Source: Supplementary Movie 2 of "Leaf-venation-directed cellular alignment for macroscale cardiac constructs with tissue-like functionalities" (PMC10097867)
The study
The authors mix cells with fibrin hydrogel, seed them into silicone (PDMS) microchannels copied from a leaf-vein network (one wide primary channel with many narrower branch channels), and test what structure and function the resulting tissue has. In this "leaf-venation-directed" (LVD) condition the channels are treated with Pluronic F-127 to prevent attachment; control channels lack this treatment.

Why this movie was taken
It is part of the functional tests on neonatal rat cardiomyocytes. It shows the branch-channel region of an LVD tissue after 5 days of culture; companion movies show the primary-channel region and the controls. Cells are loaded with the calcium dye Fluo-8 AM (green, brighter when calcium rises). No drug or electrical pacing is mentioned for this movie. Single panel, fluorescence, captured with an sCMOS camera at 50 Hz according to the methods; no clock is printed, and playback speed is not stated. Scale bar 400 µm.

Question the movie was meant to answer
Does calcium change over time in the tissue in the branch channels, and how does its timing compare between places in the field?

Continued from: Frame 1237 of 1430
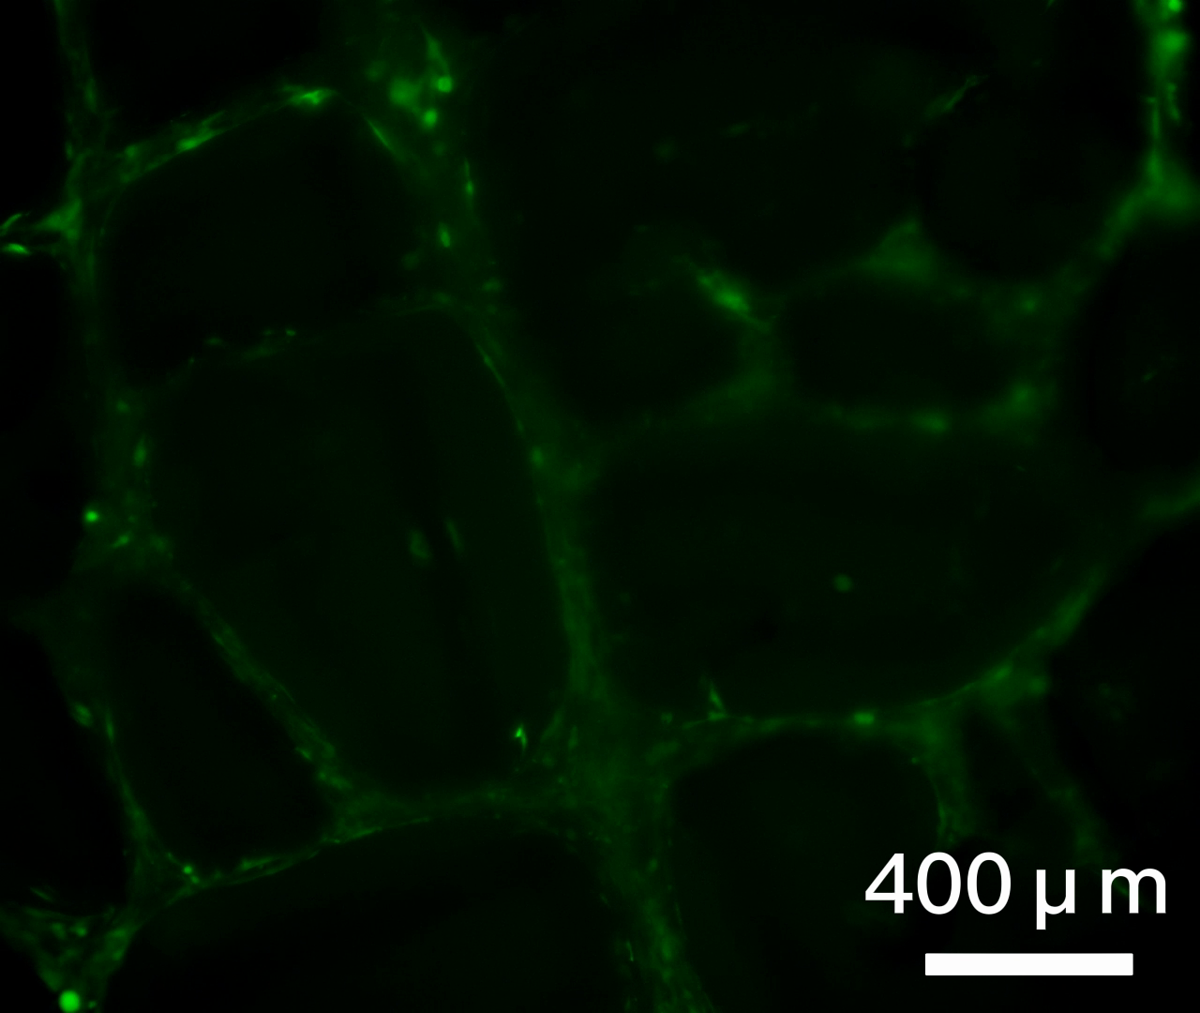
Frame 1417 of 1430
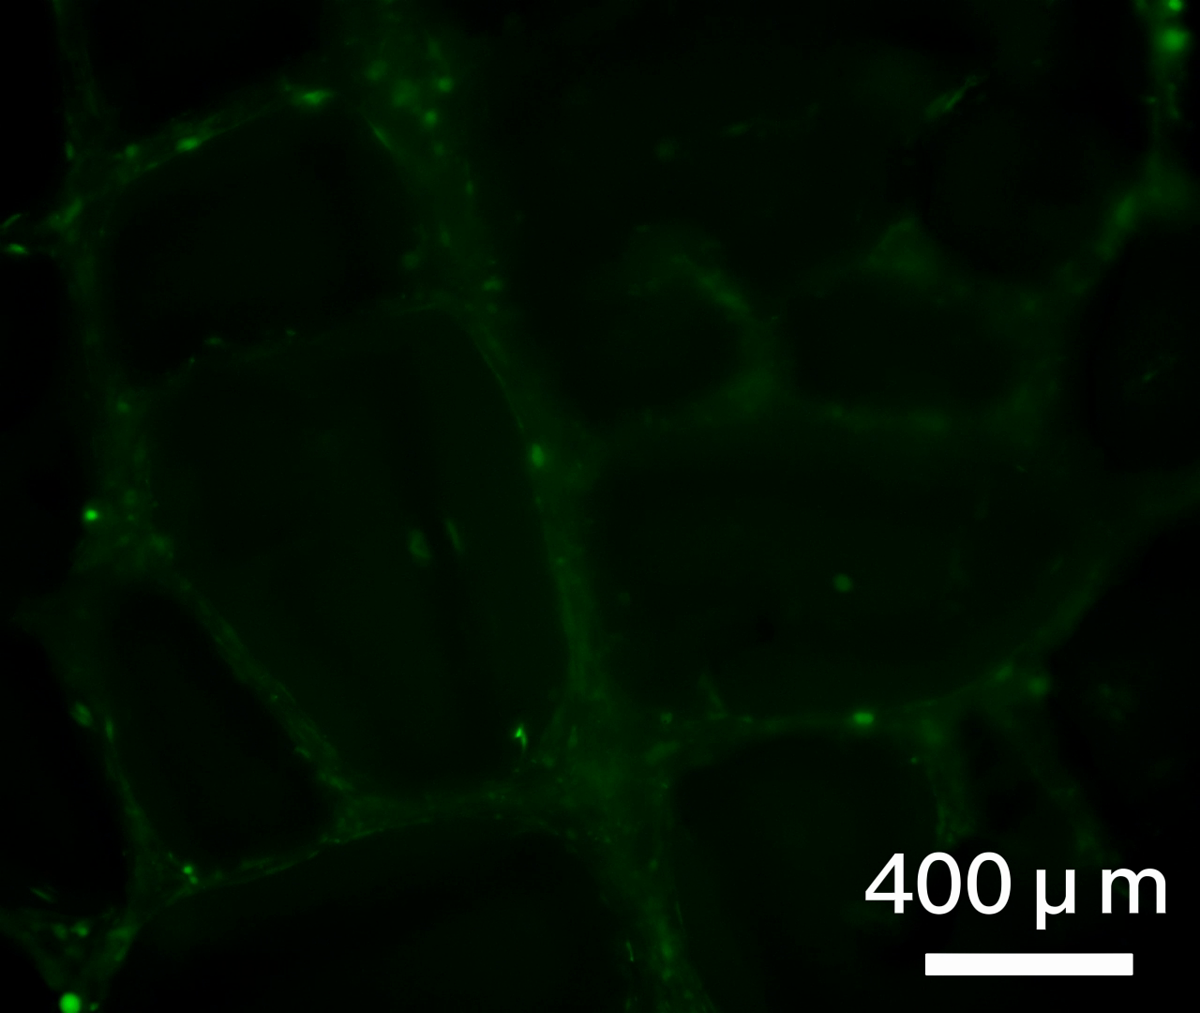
The cardiomyocytes finish clearing the eighth beat's calcium, rest in diastole, and at the very end begin another beat at one edge. Fluo-8 in the small loop, far-right strand and lower-right arc falls mostly within the first several images, then nearly levels off, and the pointed cell on the lower strand fades with them. The trunk, already nearer rest, changes less. In the last image, 28 after the eighth peak, the junction at the foot of the left strand and the strand just above it brighten by 6–9% of a full beat, while the trunk, small loop and far-right strand stay at rest. This catches an activation front in or entering that corner, direct support for conduction from there into the rest of the mesh. The seven measured intervals average about 22 images.

At the upper junction, cells that rose with the beat dim slowly, fitting coupled cells with slow clearance. The elongated cell above the loop completes its gradual rise and fades. A compact mid-trunk cell brightens late and stays raised without recruiting its neighbours.

Across the movie, branches share every beat, probably through gap junctions, while recovery differs by region. Activation generally runs from left to right; whether the pacemaker lies at that corner or outside the field remains unresolved.

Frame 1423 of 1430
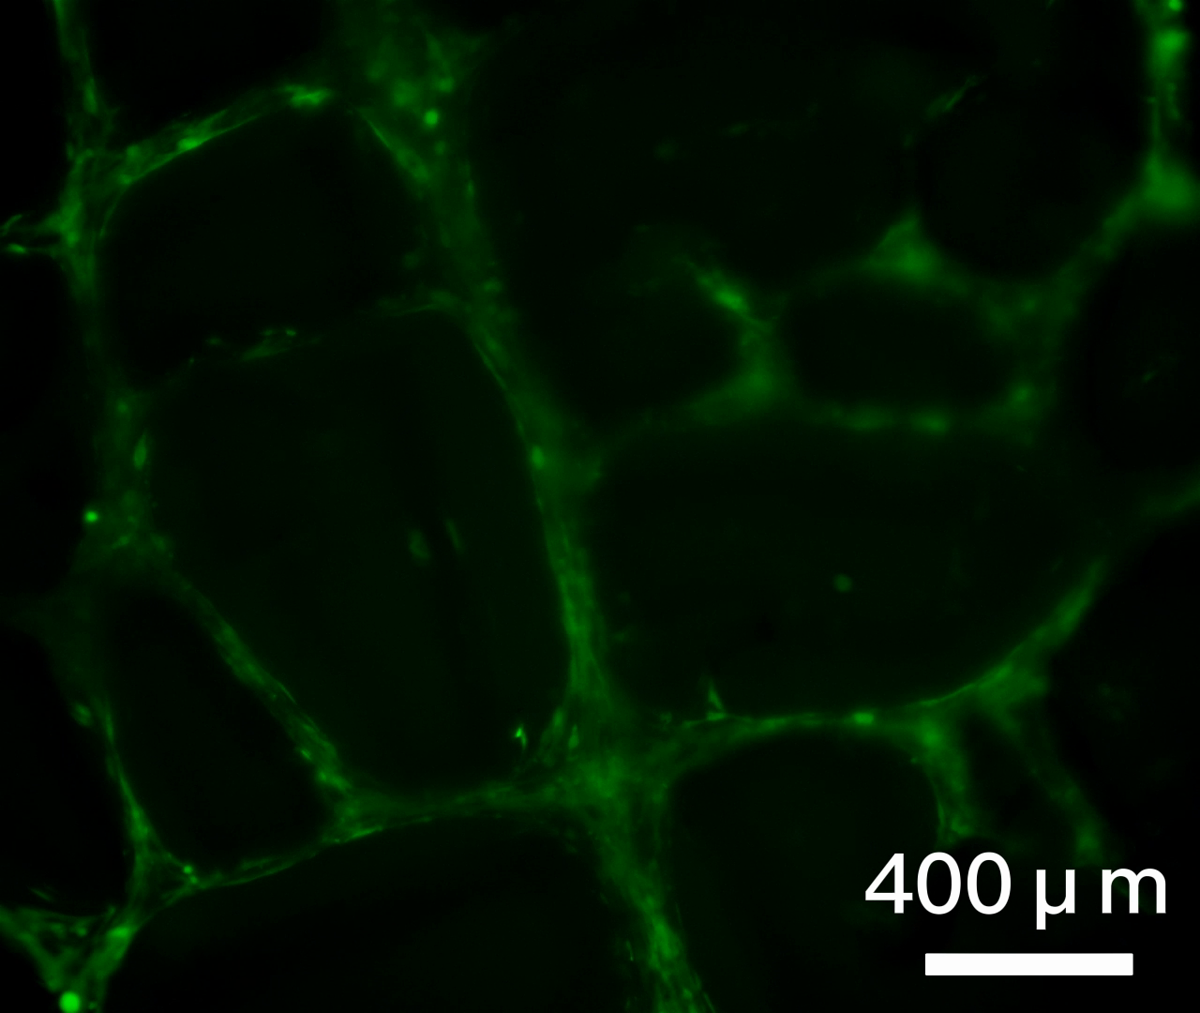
The cardiomyocytes complete the spread of a ninth network-wide beat, 29 images after the eighth's peak and so ending one of the longer pauses. The front that a single image earlier was visible only at the foot of the left strand has now reached every branch, as expected when a conducted action potential triggers ryanodine-receptor release along its path. The trunk and lower trunk are already at about their usual peak, whereas the far-right strand and the loop's far corner are at about three quarters of theirs, so the right side is again the last to fill. The whole field is thus activated within about one image interval, too fast for these images to give a conduction speed.

The pointed cell on the lower strand joins the rise, as do a few cells on the thin bridge between the left strand and the trunk, so that sparse bridge probably holds responsive myocytes. The isolated round cell stays flat. The elongated cell above the loop does not share the upstroke, consistent with a weakly coupled or non-myocyte cell. The compact mid-trunk cell was already bright beforehand, but the beat first appeared elsewhere, so it did not trigger it.

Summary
Neonatal rat cardiomyocytes, probably joined by gap junctions, form a branched mesh of strands that behaves as one excitable network. A spontaneous action potential probably spreads through it, triggering calcium entry and sarcoplasmic reticulum release in each branch. SERCA and the sodium-calcium exchanger then lower calcium; this machinery is known from other work, not tested here. The movie opens on the tail of an unseen beat, then shows nine more. It contains 200 distinct images, each held for about seven file frames, so file frames cannot be read as 50 Hz time. Intervals are 25, 19, 6, 22, 30, 30, 20 and 29 images. At 20 ms per image the mesh would beat at about 2.3 Hz, but half-decay in the trunk would then take only about 40 ms, whereas neonatal rat monolayers at room temperature needed about 280 ms to reach 30% relaxation and cycled calcium at 2.7 Hz at most [PMC5943481]. The images are probably spaced more widely, so absolute rate stays open. Fluo-8 rises within one to two images. The trunk falls to about a tenth of its rise in four to five images; the left and far-right strands and parts of the small loop need 8–13. Between beats, single cells change calcium without recruiting the network. The round cell isolated on an island stays flat, arguing against lamp flicker.

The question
Yes, calcium changes over time: Fluo-8 rises and falls in nine network-wide events (peaks near frames 130, 310, 445, 487, 643, 859, 1072 and 1216, and a rise at 1423). Every main branch joins every beat within about one image interval, and a consistent order is visible inside that interval. The left side and lower trunk lead, and the small loop, lower-right arc and far-right strand are last (frames 124, 637 and 1066). At frame 1417 only the junction at the foot of the left strand has begun to rise; one image later the whole mesh is up. Activation therefore probably runs from left to right, at a speed the images cannot fix. Recovery differs too: at frames 343, 667 and 1093 the trunk has dimmed more than the left and far-right strands. In the companion control movie of branch channels, cells and clusters flash at unrelated times (median correlation between active regions about 0, against 0.97 here), so network-wide timing is a feature of this LVD tissue, as far as one movie of each can show.

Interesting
Regional recovery. The trunk loses its signal sooner than the left and far-right strands on beat after beat, even after long pauses. Calcium clearance may vary with cell composition or local geometry. I am confident in the pattern, less in its cause, because thickness, dye load and focus also matter. Ratiometric calcium imaging with voltage mapping, then staining for SERCA2a and fibroblasts, would test it.

Shifting entry and an early beat. The first, fifth, sixth, seventh and ninth beats lead at the foot of the left strand; the second to fourth, and probably the eighth, lead at the upper junction. Murine ventricular cultures also start beats at an edge and switch sites [PMC9541716]. The fourth beat follows the third by only six images along a similar route, so it may be triggered activity at the same source, but it occurred once. Faster imaging with voltage mapping, and ryanodine-receptor or exchanger inhibition, would separate these. Confidence is moderate for the two routes, low for the cause.

Slow cells. Upper-junction cells rise with every beat but clear slowly, and some flash between beats. A few others, such as the elongated cell above the loop and compact trunk cells, show gradual rises lasting tens of images, mostly unrelated to beats. They could be weakly coupled myocytes or non-myocytes. Cell-type staining and a gap-junction blocker would distinguish them.

